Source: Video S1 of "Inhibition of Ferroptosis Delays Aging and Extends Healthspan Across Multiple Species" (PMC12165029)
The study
The authors use drugs that induce or inhibit ferroptosis, an iron-dependent cell death driven by lipid peroxidation, in cultured human fibroblasts, C. elegans and mice, and test what this does to ageing. In worms they use the inhibitor ferrostatin-1 (Fer-1).

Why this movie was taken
It belongs to the tests of behaviour in ageing wild-type (N2) C. elegans, cultured on NGM plates at 20 °C. Four panels, labelled in the frames: top left untreated control (Ctrl) at day 5, top right Fer-1 at day 5, bottom left control at day 10, bottom right Fer-1 at day 10 (days of adulthood). The legend of the related figure gives 100 µM Fer-1; the dose is not stated for the movie itself. No fluorescent marker is described; worms appear dark on a grey background. The paper recorded movement trajectories with a stereomicroscope over 20 s; that this movie shows those same recordings, in real time, is likely but not stated. No clock or scale bar is visible in the first and last frames. About half of the 587 frames are duplicates.

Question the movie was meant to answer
How do worms move at day 5 and day 10 of adulthood, and does movement differ between control and Fer-1-treated worms?

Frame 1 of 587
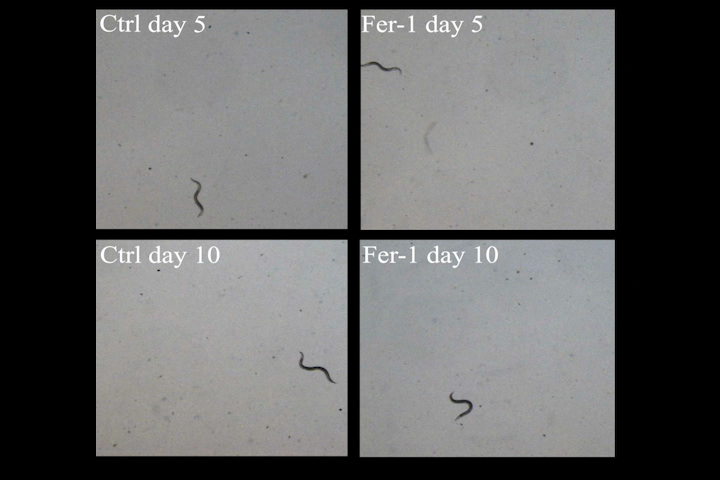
Each panel follows an adult C. elegans lying on its side on agar, where it moves by passing dorsoventral bends along its body. From other work, 95 body-wall muscle cells in four longitudinal bands produce these bends: cholinergic motor neurons contract one side while GABAergic neurons relax the other, and stretch feedback helps carry the wave from head to tail. The pressurised body and elastic cuticle act as the skeleton, and pushing against the agar turns the wave into thrust. With age, both muscle and neuromuscular transmission decline, and so does the drive to move. Fer-1 traps lipid radicals and so blocks the peroxidation that drives ferroptosis; the movie asks whether movement at days 5 and 10 differs with it, though crawling alone cannot show which tissue is protected.

All four worms hold curved postures, so opposing muscles have set regional bends even at day 10. The day-5 worms and the day-10 control show S-shaped waves, while the Fer-1 day-10 worm is folded into a deeper bend, perhaps a turn. The pale curved shape in the Fer-1 day-5 panel is possibly an out-of-focus worm or a track. A single posture reveals neither speed nor vigour, so no treatment effect can be read yet.

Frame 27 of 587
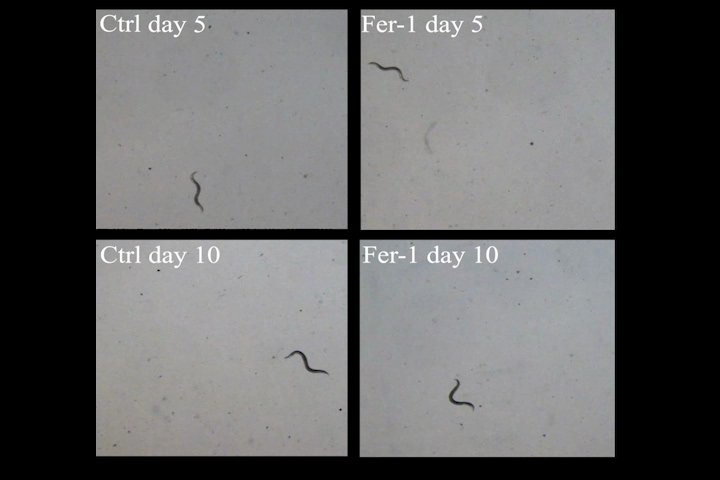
The Fer-1 day-10 worm is reversing. Its body slides by about a third of a body length: the leading end extends from the first bend, that bend comes to lie mid-body, and the trailing end slides round the old rear bend. The trailing end is probably the head, because it darkens in steps with a plateau behind the tip, whereas the leading end darkens smoothly as a tapering tail does. The bends stay nearly fixed on the agar, so the wave must be running from tail to head with little slip. In other work, A-class motor neurons drive this backward rhythm (PMC8966088). What triggered it lies before the movie begins, and its deep fold need not yet be a turn.

The other three crawl forward, so motor neurons and body-wall muscle still produce a travelling wave at both ages. The day-10 control advances nearly a quarter of a body length while its head swings into a new bend, the Fer-1 day-5 worm about the same, and the day-5 control about an eighth. Spontaneous speed varies, and one worm per group settles nothing about Fer-1. The pale curved shape stays put, favouring a track or mark over a moving worm.

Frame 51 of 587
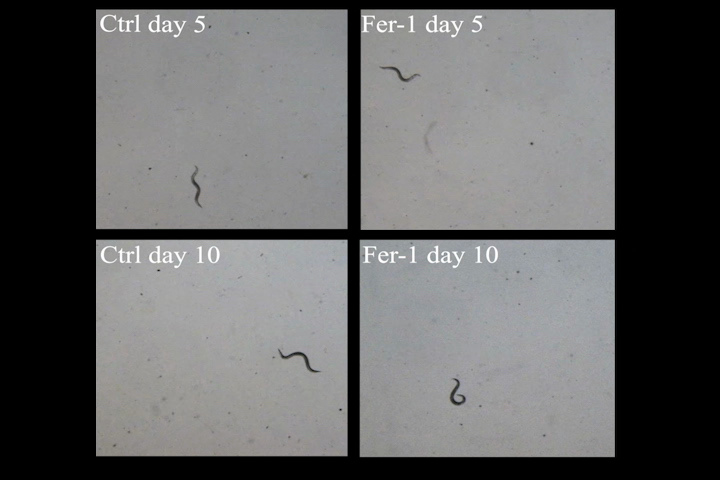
The Fer-1 day-10 worm stops reversing and begins to turn. Its tail, which had been leading, halts soon after the last frame and keeps a small hook, while the head end that had trailed first straightens, then curls steadily inward until it nearly meets the mid-body. It bends to the same side as the existing fold. Strong contraction along one side, with the other side relaxed, would give this shape, the start of an omega turn. In other studies such a turn begins with a steep ventral head bend as forward movement resumes after a reversal, and the head motor neurons RIV and SMD are implicated (PMC3614513); which side is ventral cannot be seen here. This old worm can still bend deeply, and its small displacement need not mean weakness.

The other three keep crawling. The Fer-1 day-5 worm now advances furthest, over a quarter of a body length, and swings its head into a new bend. The day-10 control covers about a sixth and starts an opposite bend at its front; the day-5 control covers about an eighth. The worms are thus in different behavioural states, which affects displacement as much as age or drug might.

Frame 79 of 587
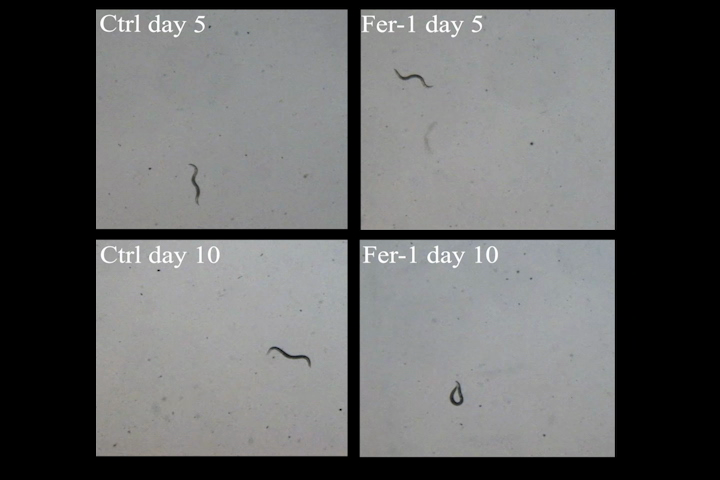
The Fer-1 day-10 worm is carrying its deep bend through into an omega-like turn. Its head uncurls from beside the mid-body and runs back along the other half until it reaches the tail, closing the body into a teardrop loop. The bend stays at nearly the same place on the agar while more anterior body passes through it, so contraction on the inner side has probably moved backward along the body as the head muscles relaxed. The head now points almost opposite to its heading during the reversal, which supports steering over a stalled coil. The order seen here, backing, then a deep head bend, then the head sliding along the body, matches the reversal and omega turn known from escape and navigation in other studies (PMC3614513), but no stimulus is visible, so this one may be spontaneous.

The Fer-1 day-5 worm still advances most, about a third of a body length. The day-10 control covers roughly a fifth as its front switches from one bend to the opposite one, showing intact alternation. The day-5 control covers about a tenth but swings its front sideways, so low displacement again does not mean paralysis.

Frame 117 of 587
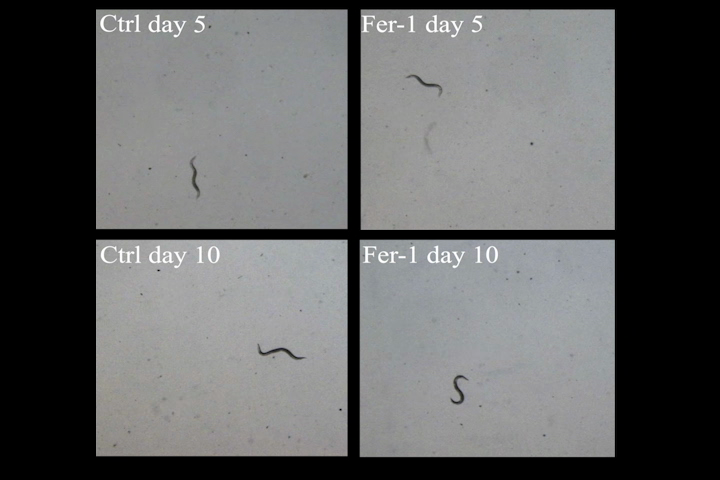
The Fer-1 day-10 worm completes its omega-like turn and resumes crawling. Its presumed head slides past the tail, leaves the loop and makes the opposite bend, while the tail recedes around the old deep bend, opening the ring into an S. The lasting change of heading supports the steering interpretation. The anterior muscles have probably switched sides while contraction persists farther back, so the turn passes toward the tail as an exaggerated part of the crawling wave. Leaving the coil shows that this worm can release a deep contraction and restart alternation, but one turn cannot show that Fer-1 preserved this ability.

The other worms keep crawling. The Fer-1 day-5 worm advances about a third of a body length and the day-10 control about a fifth, its old front bend now lying farther back as its front forms the opposite one. The day-5 control straightens its hooked front and covers about a sixth, so its sideways swing probably belonged to slow forward crawling.

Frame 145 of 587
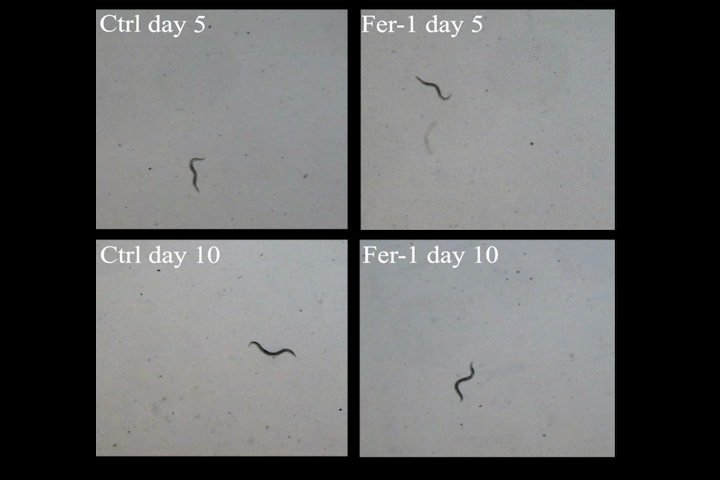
The Fer-1 day-10 worm has returned from its turn to ordinary crawling. Its head reaches out of the old front bend and curves to the opposite side, that bend comes to lie mid-body, and the tail slips round the rear bend, losing its hook. Deep contraction has therefore probably run off the tail while the head muscles set up a shallower, alternating wave. The worm advances about a quarter of a body length, now the most of the four, which supports the view that its earlier small displacement came from turning rather than weakness.

The day-5 control bends its front steadily to one side, almost at a right angle, while its body advances only about a seventh of a body length. This could begin a steering turn or be a deep exploratory head swing. The Fer-1 day-5 worm covers about a fifth and the day-10 control about a sixth as their fronts switch sides, so choice of behaviour still hides any age or drug effect.

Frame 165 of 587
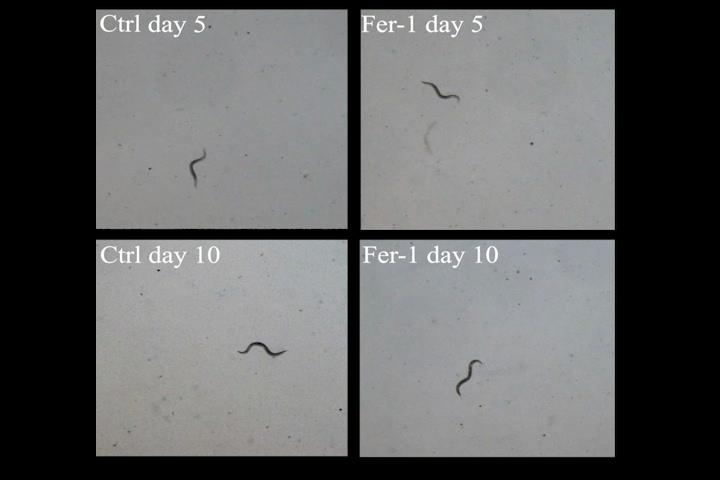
The day-10 control completes roughly half a crawling cycle, so each body region reverses its bend as the wave passes through. Its front bend comes to lie farther back while the leading end begins the opposite bend, and the tail slips out of the old rear bend. Body-wall muscles on each side are probably taking turns contracting and relaxing, and the nearly fixed bends show that little thrust is lost to slip. It advances about a quarter of a body length, so this untreated old worm still coordinates a full wave.

The day-5 control did not make a turn: its deeply bent front swings back toward the original heading while the bend moves toward mid-body. That favours a deep head swing within slow forward crawling; its rear advances about a seventh.

The Fer-1 day-5 worm covers about a fifth as its front reverses its hook. The Fer-1 day-10 worm moves a little less while bending its head to one side, so its post-turn lead has not lasted.

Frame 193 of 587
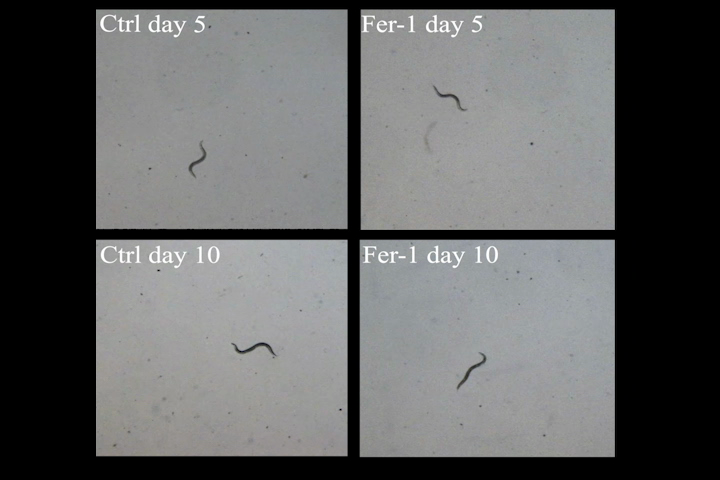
The Fer-1 day-10 worm sweeps its head steadily from one side to the other, uncurling the old hook and forming the opposite one, so dorsal and ventral head muscles have probably exchanged contraction and relaxation. Behind the head, the previous front bend flattens instead of moving back at full depth, and the rear bend straightens, leaving a long, nearly straight trunk. Shallow bends give less sideways grip on the agar, which may explain why this worm advances least, about a sixth of a body length. It could be damping of the wave along the trunk or just a brief steering adjustment.

The day-5 control now covers about a quarter of a body length, its deep bend moving back while a new opposite one forms in front, which confirms forward crawling after the head swing. The Fer-1 day-5 worm covers a similar distance, and the day-10 control about a fifth while reversing its front bend. With the groups so close, neither age nor Fer-1 visibly separates their speeds here.

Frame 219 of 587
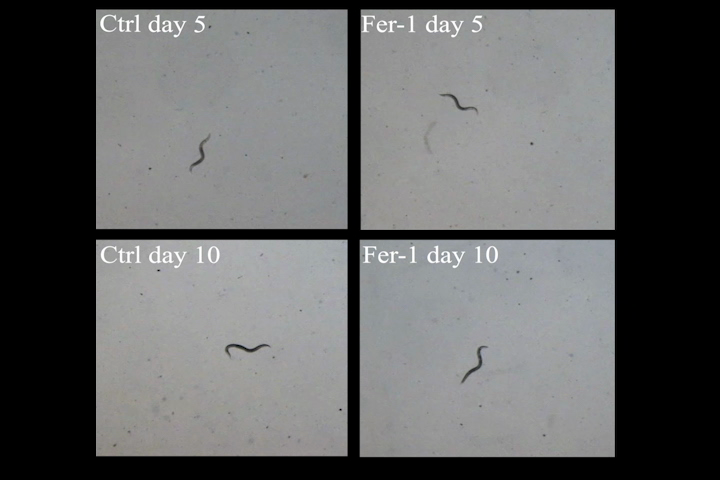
The Fer-1 day-10 worm restores a bending wave along the trunk that had gone nearly straight. Its old front bend moves back and now curves the middle of the body, while the head swings over to the opposite side and only the tail region stays fairly straight. This favours a brief steering adjustment over a lasting failure to pass the wave rearward, though the worm still advances only about a sixth of a body length.

All four heads switch sides about once in this interval, so the head circuits are alternating dorsal and ventral muscle at similar rates. If the movie is the 20 s recording in real time, that is roughly one switch per second. The day-10 control does this cleanly, its head passing from one hook to the opposite one as the body advances about a fifth. The Fer-1 day-5 worm covers about a quarter and the day-5 control about a seventh. Distance gained per bend therefore probably varies more here than bending rate, without sorting by age or drug.

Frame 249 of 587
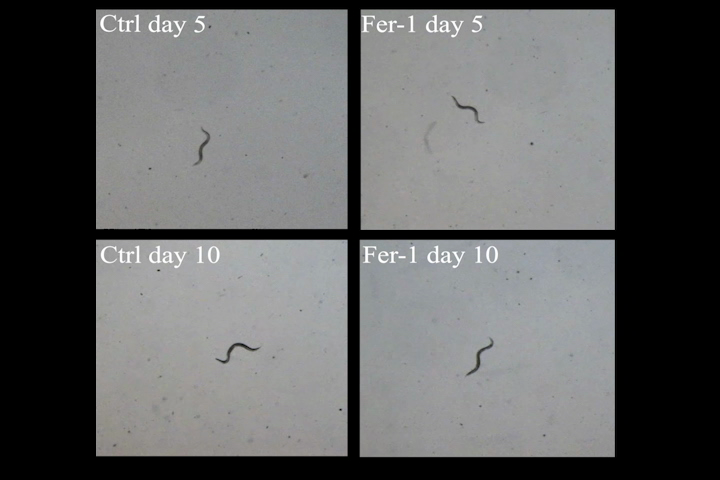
The bending wave in the Fer-1 day-10 worm has now reached its rear. The tail region that was nearly straight takes on a bend, the mid-body stays curved, and the head uncurls from one hook and begins the opposite one. The order, head first and then trunk and tail, fits muscle contraction being handed backward from segment to segment, and it strengthens the view that the earlier flattening was a brief adjustment. With deeper trunk bends to push against, this worm advances about a fifth of a body length, slightly more than before; better sideways grip probably contributes.

The other three also switch head bends about once, so the rhythm noted earlier continues at both ages. The day-10 control advances about a fifth as its old front bend comes to lie farther back, the Fer-1 day-5 worm about a quarter and the day-5 control about a sixth. The untreated day-5 worm remains among the slowest, so these individuals show no simple decline with age. The Fer-1 day-5 worm has outpaced it in every interval so far, a steady gap that fits a Fer-1 benefit but equally a naturally faster animal.

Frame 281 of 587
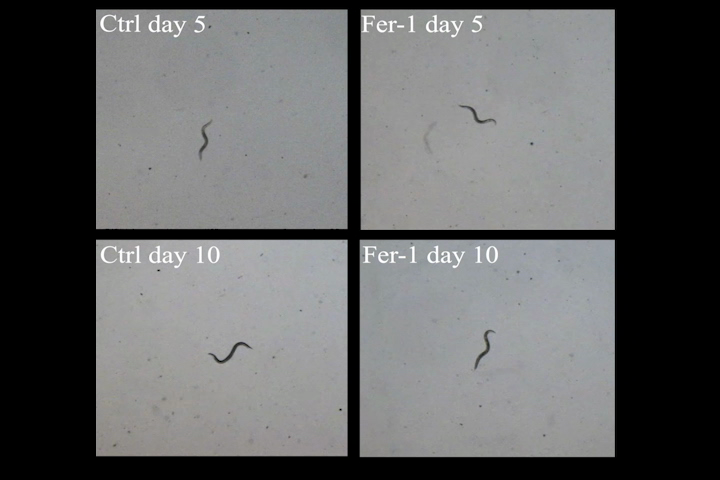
The Fer-1 day-10 worm continues its restored forward wave and starts the next half-cycle from the head. Its head first pushes forward still bent to the old side, then uncurls and hooks the opposite way late in the interval. The old front bend is left behind it, just ahead of mid-body, while the rear stays only gently curved. Dorsal and ventral head muscles have probably swapped contraction and relaxation while stretch feedback hands the older bend backward. The worm advances about a fifth to a quarter of a body length, so its speed has held or risen slightly despite shallow rear bends; trunk bend depth is therefore not the only limit on its progress.

The Fer-1 day-5 worm covers about a quarter and the day-5 control about a fifth, each switching its head side once. The day-10 control instead keeps its neck bent to the same side throughout, so it does not complete a head switch, and it moves least, about a sixth. Longer contraction on one side would curve its course, so this may be gradual steering; one slow half-cycle is not evidence of age-related decline or Fer-1 protection.

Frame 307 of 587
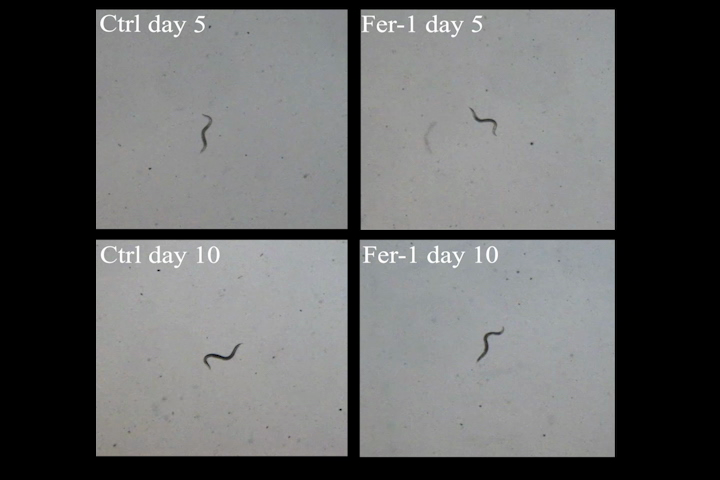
The day-10 control passes through another half-cycle: its head relaxes one bend and hooks to the opposite side, the old front bend stays nearly in place on the agar as more of the body threads into it, and the tail straightens out of its rear bend. Muscle activity is therefore still being handed from head to tail with little slip. It advances about a fifth of a body length, so its slightly slower spell did not deepen into a decline.

The Fer-1 day-5 worm instead deepens the bend its head already held, turning its front almost at a right angle to the mid-body while its tail still follows by about a quarter of a body length. Sustained contraction on one side of the anterior could be steering, or simply a longer phase of the head swing.

The Fer-1 day-10 worm extends its head, then flicks it to the other side as the bend behind sharpens; it and the day-5 control, which also switches sides, each cover about a fifth. Neither age nor Fer-1 clearly separates them.

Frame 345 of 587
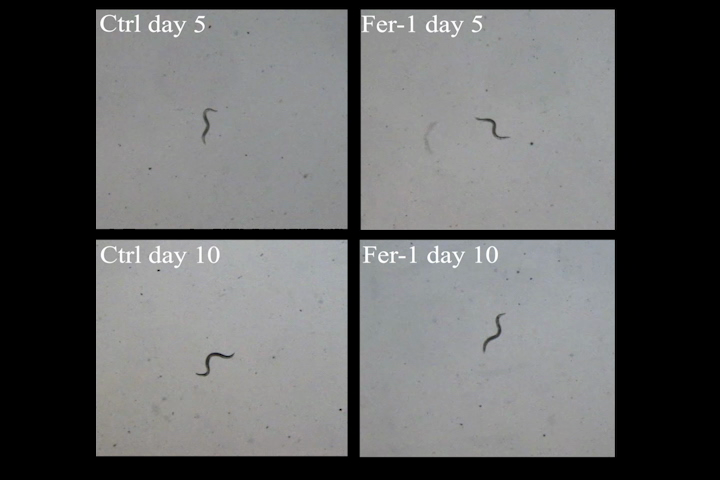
The Fer-1 day-10 worm now carries clear bends along most of its body. Its head first curls further to the side it already favoured, then extends and hooks the opposite way. The old front bend stays almost in place on the agar as the body threads through it, and now shapes the rear half. Contraction and relaxation have probably swapped in the head while the older bend is handed tailward. The tail follows by about a quarter of a body length, further evidence that the earlier flattened trunk was temporary.

The Fer-1 day-5 worm was not starting a turn: its front swings out of the deep bend to the opposite side and forward travel continues, also by about a quarter. The day-10 control matches this, and the day-5 control covers about a fifth, each reversing its head bend once. The interval is longer than the last, so these slightly larger advances need not mean acceleration. Coordination remains intact in all four, without separation by age or Fer-1.

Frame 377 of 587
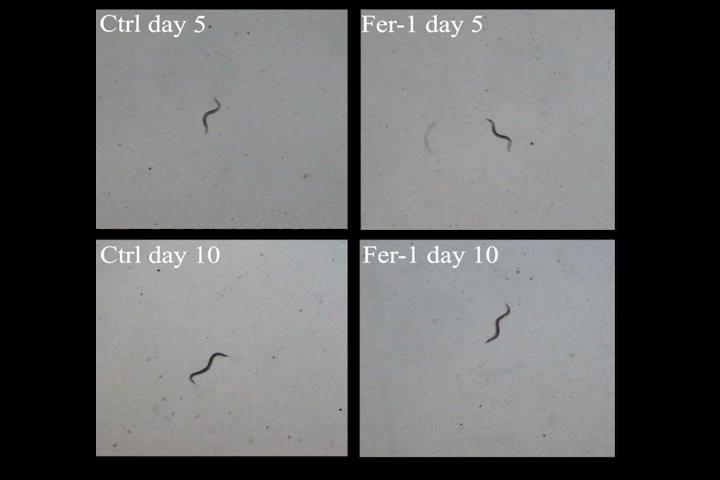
The day-10 control now flattens part of its wave, as the Fer-1 day-10 worm did earlier. Its head extends from the old bend and then hooks to the opposite side late in the interval, so the head muscles still alternate. But the previous front bend eases into a long, shallow diagonal instead of staying deep as the body threads through it. Its mid-body still advances nearly a fifth of a body length, much the same pace as before, although the tail tip lags at about an eighth. Weaker trunk contraction, or a small change of heading that unbends the trunk, could explain the flattening. Its appearance in both day-10 worms might hint at variable trunk drive with age, but one brief episode in each, without loss of speed here, is weak evidence.

The Fer-1 day-10 worm keeps clear alternating bends and covers about a fifth of a body length. The Fer-1 day-5 worm covers a fifth and the day-5 control nearly a quarter, each switching head side once, so the day-5 control is no longer among the slowest and briefly matches its treated partner.

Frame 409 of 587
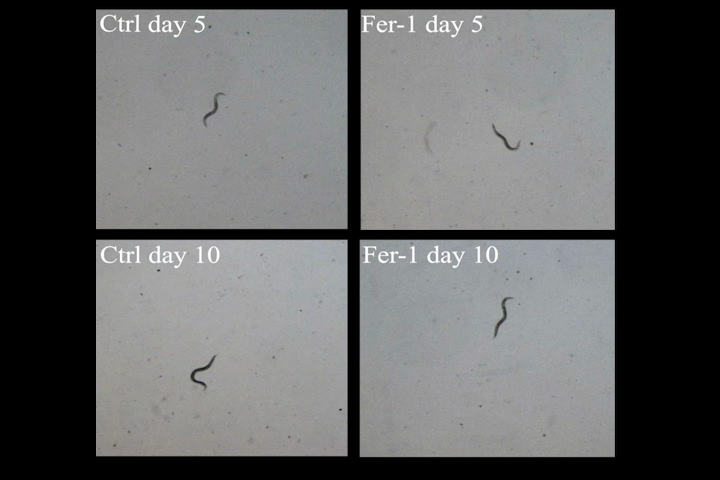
The day-10 control now steers through its front end. Its head muscles hold contraction on the side they had just chosen, curling the head from a small hook into a deep bend of well over a right angle, and late in the interval the head swings out to the opposite side on a new heading. The deep bend stays almost in place as the body threads into it, and the tail follows by about a quarter of a body length. This favours the earlier flattened trunk having been part of a change of heading rather than failing muscle, and weakens the hint of age-related loss of trunk drive. Unlike the Fer-1 day-10 worm's omega-like turn, the head never closes on the trunk.

The other three keep crawling, each moving its head bend to the opposite side and advancing about a fifth of a body length. Both old worms have thus steered with deep bends, so this capacity does not separate control from Fer-1 here.

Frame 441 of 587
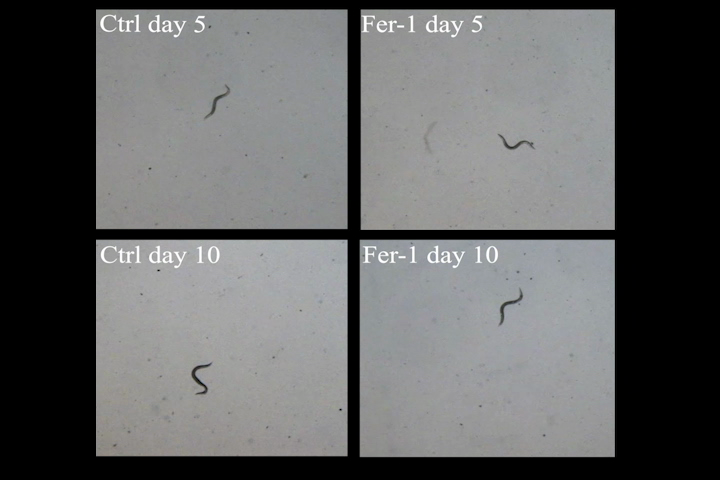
The Fer-1 day-10 worm steps through a clean half-cycle. Its head first extends further in the direction it was hooked, drawing the neck into nearly a right angle, then swings to the opposite side. Behind it the old bend stays almost in place as the body threads through, so head muscles have probably traded contraction and relaxation while the older contraction is handed tailward. Its tail follows by about a quarter of a body length.

The day-10 control's deep steering bend now curves its mid-body, and its head hooks to the opposite side, closing the body into a compact S. Its tail advances about a sixth, so the change of heading is passing back as ordinary crawling.

The Fer-1 day-5 worm brings its nose to a dark speck and continues past without reversing, its tail advancing steadily by about a quarter. In other studies, nose touch often triggers backing; here contact is unproven. The day-5 control switches head side and covers about a fifth. The groups still overlap.

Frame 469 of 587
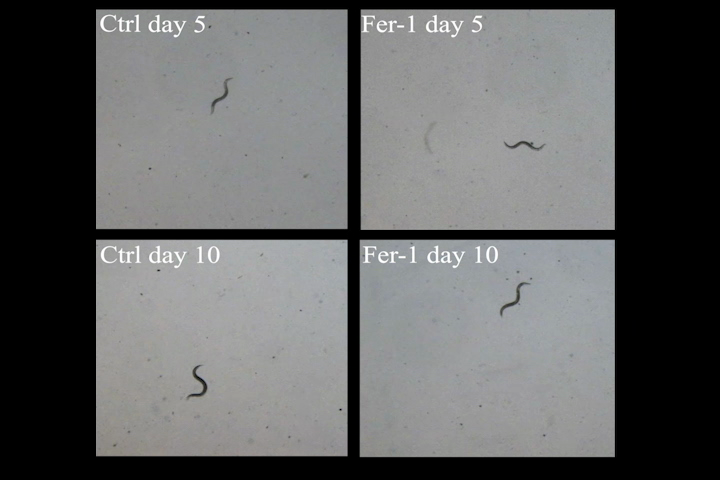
The Fer-1 day-5 worm keeps crawling forward past the dark speck: its head, bent to one side as it leaves the speck, curls to the opposite side, while the speck stays in place beside its front half. It does not back up, so any contact did not trigger an escape reversal. In other studies, sensory neurons such as ASH, FLP and OLQ drive backing after nose touch, but this worm may have only grazed the object, so its touch sense cannot be judged. Its bends become shallower, yet its tail follows by about a fifth of a body length.

The day-10 control has left its steering turn for ordinary crawling. Its head reaches out of the old hook and the tip just starts to bend the other way, while its tail slips round the rear bend, which holds its place. Contraction there has probably passed tailward. The Fer-1 day-10 worm and day-5 control switch head side cleanly. All three also advance about a fifth, the closest match so far, with no separation by age or Fer-1.

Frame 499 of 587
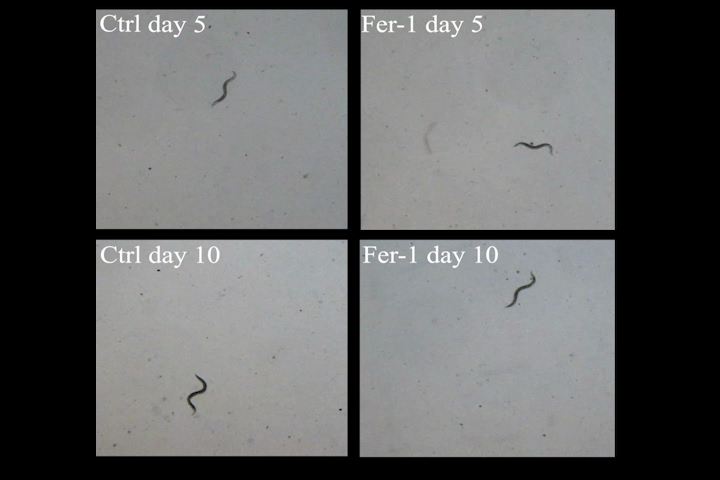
The Fer-1 day-10 worm steps through another half-cycle. Its head first extends out of the old bend, then sweeps to the opposite side, while the bend behind it stays almost in place as the body threads in. Head muscles have probably traded contraction and relaxation again. The sweep carries its head past one of a cluster of dark specks without backing up, so like the Fer-1 day-5 worm it shows no escape reversal; contact is unproven, and the swing fits the ordinary rhythm without needing avoidance.

The Fer-1 day-5 worm continues past its own speck, which now lies beside mid-body. Its trunk stays shallow while its head hooks sharply to the other side, yet its tail follows by about a quarter of a body length, so shallow bends still gain enough grip. The day-10 control completes the head bend it had just begun, and its tail clears the old rear bend. It and the Fer-1 day-10 worm advance about a fifth, the day-5 control about a sixth. Neither age nor Fer-1 separates them.

